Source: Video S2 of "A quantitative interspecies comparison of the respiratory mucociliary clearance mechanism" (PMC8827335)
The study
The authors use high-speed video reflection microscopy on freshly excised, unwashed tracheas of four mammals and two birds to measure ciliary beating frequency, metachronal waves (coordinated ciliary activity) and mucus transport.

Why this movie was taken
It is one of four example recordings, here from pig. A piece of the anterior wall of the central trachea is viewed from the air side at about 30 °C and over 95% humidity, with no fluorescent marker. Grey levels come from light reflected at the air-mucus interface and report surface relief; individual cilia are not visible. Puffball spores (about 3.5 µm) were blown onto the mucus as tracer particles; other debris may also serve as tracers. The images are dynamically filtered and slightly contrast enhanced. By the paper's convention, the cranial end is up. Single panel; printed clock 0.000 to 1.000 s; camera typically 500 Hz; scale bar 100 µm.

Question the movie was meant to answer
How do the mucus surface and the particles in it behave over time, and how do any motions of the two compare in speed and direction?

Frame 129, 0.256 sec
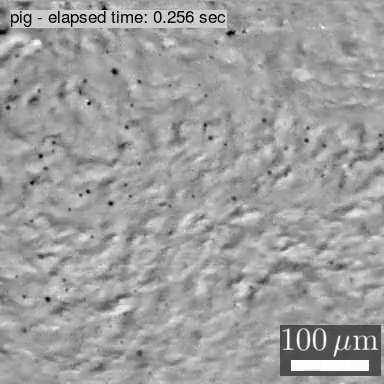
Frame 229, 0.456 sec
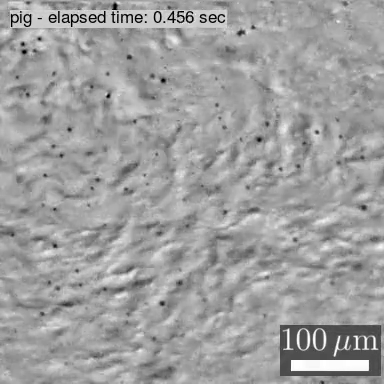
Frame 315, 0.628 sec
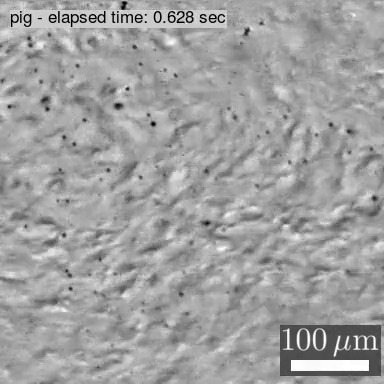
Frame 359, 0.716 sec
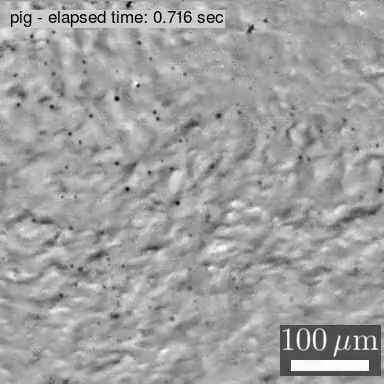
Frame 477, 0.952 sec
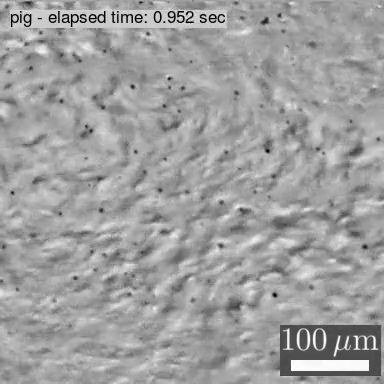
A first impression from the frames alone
Crests repeatedly travel cranially and end at one fixed line: a one-way wave with a fixed end point. Seen: in the kymograph the bright crest is not a simple rise-and-collapse pulse. In most cycles it starts roughly 20 µm caudal to the trough line, slides cranially for most of a cycle (about 90-110 ms, so roughly 0.2 mm/s along the line), and ends where a dark trough forms. The next crest then starts caudally again. The reverse slope is not evident. The apparent motion is about three times the cranial component of spore drift and differs from the earlier single rightward highlight at 0.7 mm/s. Inference: ciliated cells caudal to the line fire in sequence toward a boundary where the wave stops, perhaps a non-ciliated strip or a change in ciliary phase or polarity. This qualifies the note that deformations here merely rise and collapse.

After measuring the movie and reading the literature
Ripples repeatedly die at one fixed spot
In this pig windpipe movie, a small ripple in the mucus surface travels 12–18 µm towards the head in each of nine measured beats and fades at the same place every time, although the mucus itself drifts past, so that place is probably set by the tissue below.

Cilia shake the mucus from below, and this movie records the slope of its surface. The question was whether, at one site, ripples repeatedly run towards the head and stop at one line.

What cannot be tested comes first. Cilia are invisible here, so neither sequential firing of cells nor the cause of the edge, whether a non-ciliated cell, a polarity change or the mucus itself, can be checked. The record is one second long.

What is seen: the site beats about every 100 ms. In nine of nine complete cycles the crest moves cranially, by centroid (149 µm/s), block matching (127 µm/s) and optical flow (177 µm/s). The edge where it ends stays on one row in nine of nine time windows. Five nearby spores drift at about 53 µm/s cranially, enough to carry a mucus-borne edge some 41 pixels. The end point therefore does not move with the mucus and probably belongs to the tissue.

Several measurements narrow the finding. Optical flow and block matching both find a rightward component in nine of nine cycles, so the true path may be diagonal; but the averaged ridge rises without sliding, so the cranial slope is not merely an aperture effect. The patch also has a caudal limit, and weaker, non-travelling oscillation continues beyond the line. The line is about 25 µm wide: a small island, not a wave reaching a long barrier. It coincides with a codec block row, which may sharpen it.

How common is it? This pig movie has 35 sharp cranial edges, 25 holding in every window, against two to six edges in random fields with the same spectrum. Only three of the 35 also show cranial travel in every window, including this site. Two of the three other movies have one such site each, and the turkey-like fourth file has none by this criterion. No surrogate edge (0 of 11) shows the combination, but these counts are small. Activity maps repeat between halves in all four movies.

The best reading is a short metachronal wavelet confined to a patch fixed in the tissue (about 75%). Its cellular basis is inference.

The source paper states that the field is disordered, with correlation lost within a wavelength and wavelets in many directions, but all its figures show averages, a still or the setup. The nearest paper opened, from the same method, calls this a patchwork of fading wavelets; an earlier model ties patches to unciliated cells. What remains new is narrow: one end point, located and shown to hold for nine beats under moving mucus.

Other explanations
1. Oblique ridge sliding sideways (the stated refuter): about 10% as the whole explanation. For: rightward motion in 9 of 9 cycles by optical flow and block matching, strongest at the left end (208 ± 43 µm/s). Against: cranial motion in 9 of 9 by all methods; ridge normal points along the trachea (about 96 degrees), and the averaged ridge rises without sliding. A true path that is diagonal, cranial and rightward, remains possible.
2. Feature carried by mucus: under 2%.
3. Codec artefact: under 3% for the wave; it may sharpen the line. Edge rows of the 35 sites show no clustering at block rows.
4. Chance patch in a random narrow-band field: about 5-10%. Surrogates have 0-1 sites with ratio above 2.5 against 9 real; but see the small counts for the combined pattern.
5. Non-ciliated strip or reversal of polarity as the cause of the edge: about 25%, cannot be tested here. A long strip is disfavoured by the 25 µm width and residual oscillation; no reversed travel was seen beyond the line.
6. Optical sign effect: grey level reports slope, so two faces of a bump give opposite signs; may produce the antiphase beyond the line. About 40%, compatible with the main reading.

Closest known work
Nearest: PMC13672628 (opened): same method on airway cultures, describes a patchwork of wavelets fading in space and time and local coordination that varies as mucus passes. Left as new: one end point located and shown to hold over nine measured beats while mucus drifts.
PMC6994478 (opened): model in which patches follow the distribution of unciliated cells; anticipates the reader's inference, no such measurement in tissue.
PMC9940908 (opened): zebrafish nose, local synchronisation domains with wave direction relatively stable in time; different tissue, and no fixed end line found in passages read.
PMC7468155 (opened): stained human trachea cilia; nothing on wave ends in passages read.
PMC5799192 and PMC4528573: abstract openings only. Ryser et al. 2007 not opened, known through citations.

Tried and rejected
Argmax crest tracking in a wide window jumped to neighbouring crests; replaced by phase averaging, centroids and optical flow. My first claim of no consistent sideways motion is withdrawn: two of three methods find rightward motion. Pig field-average wave speed is not claimed because the correlogram peak jumped. A field-wide cranial bias was rejected: 58% of the pig field moves up, 78% rightward. Counts of 52 and 39 edge sites from looser masks are superseded by 35. Mucus drift and simple rise-and-collapse are not supported.

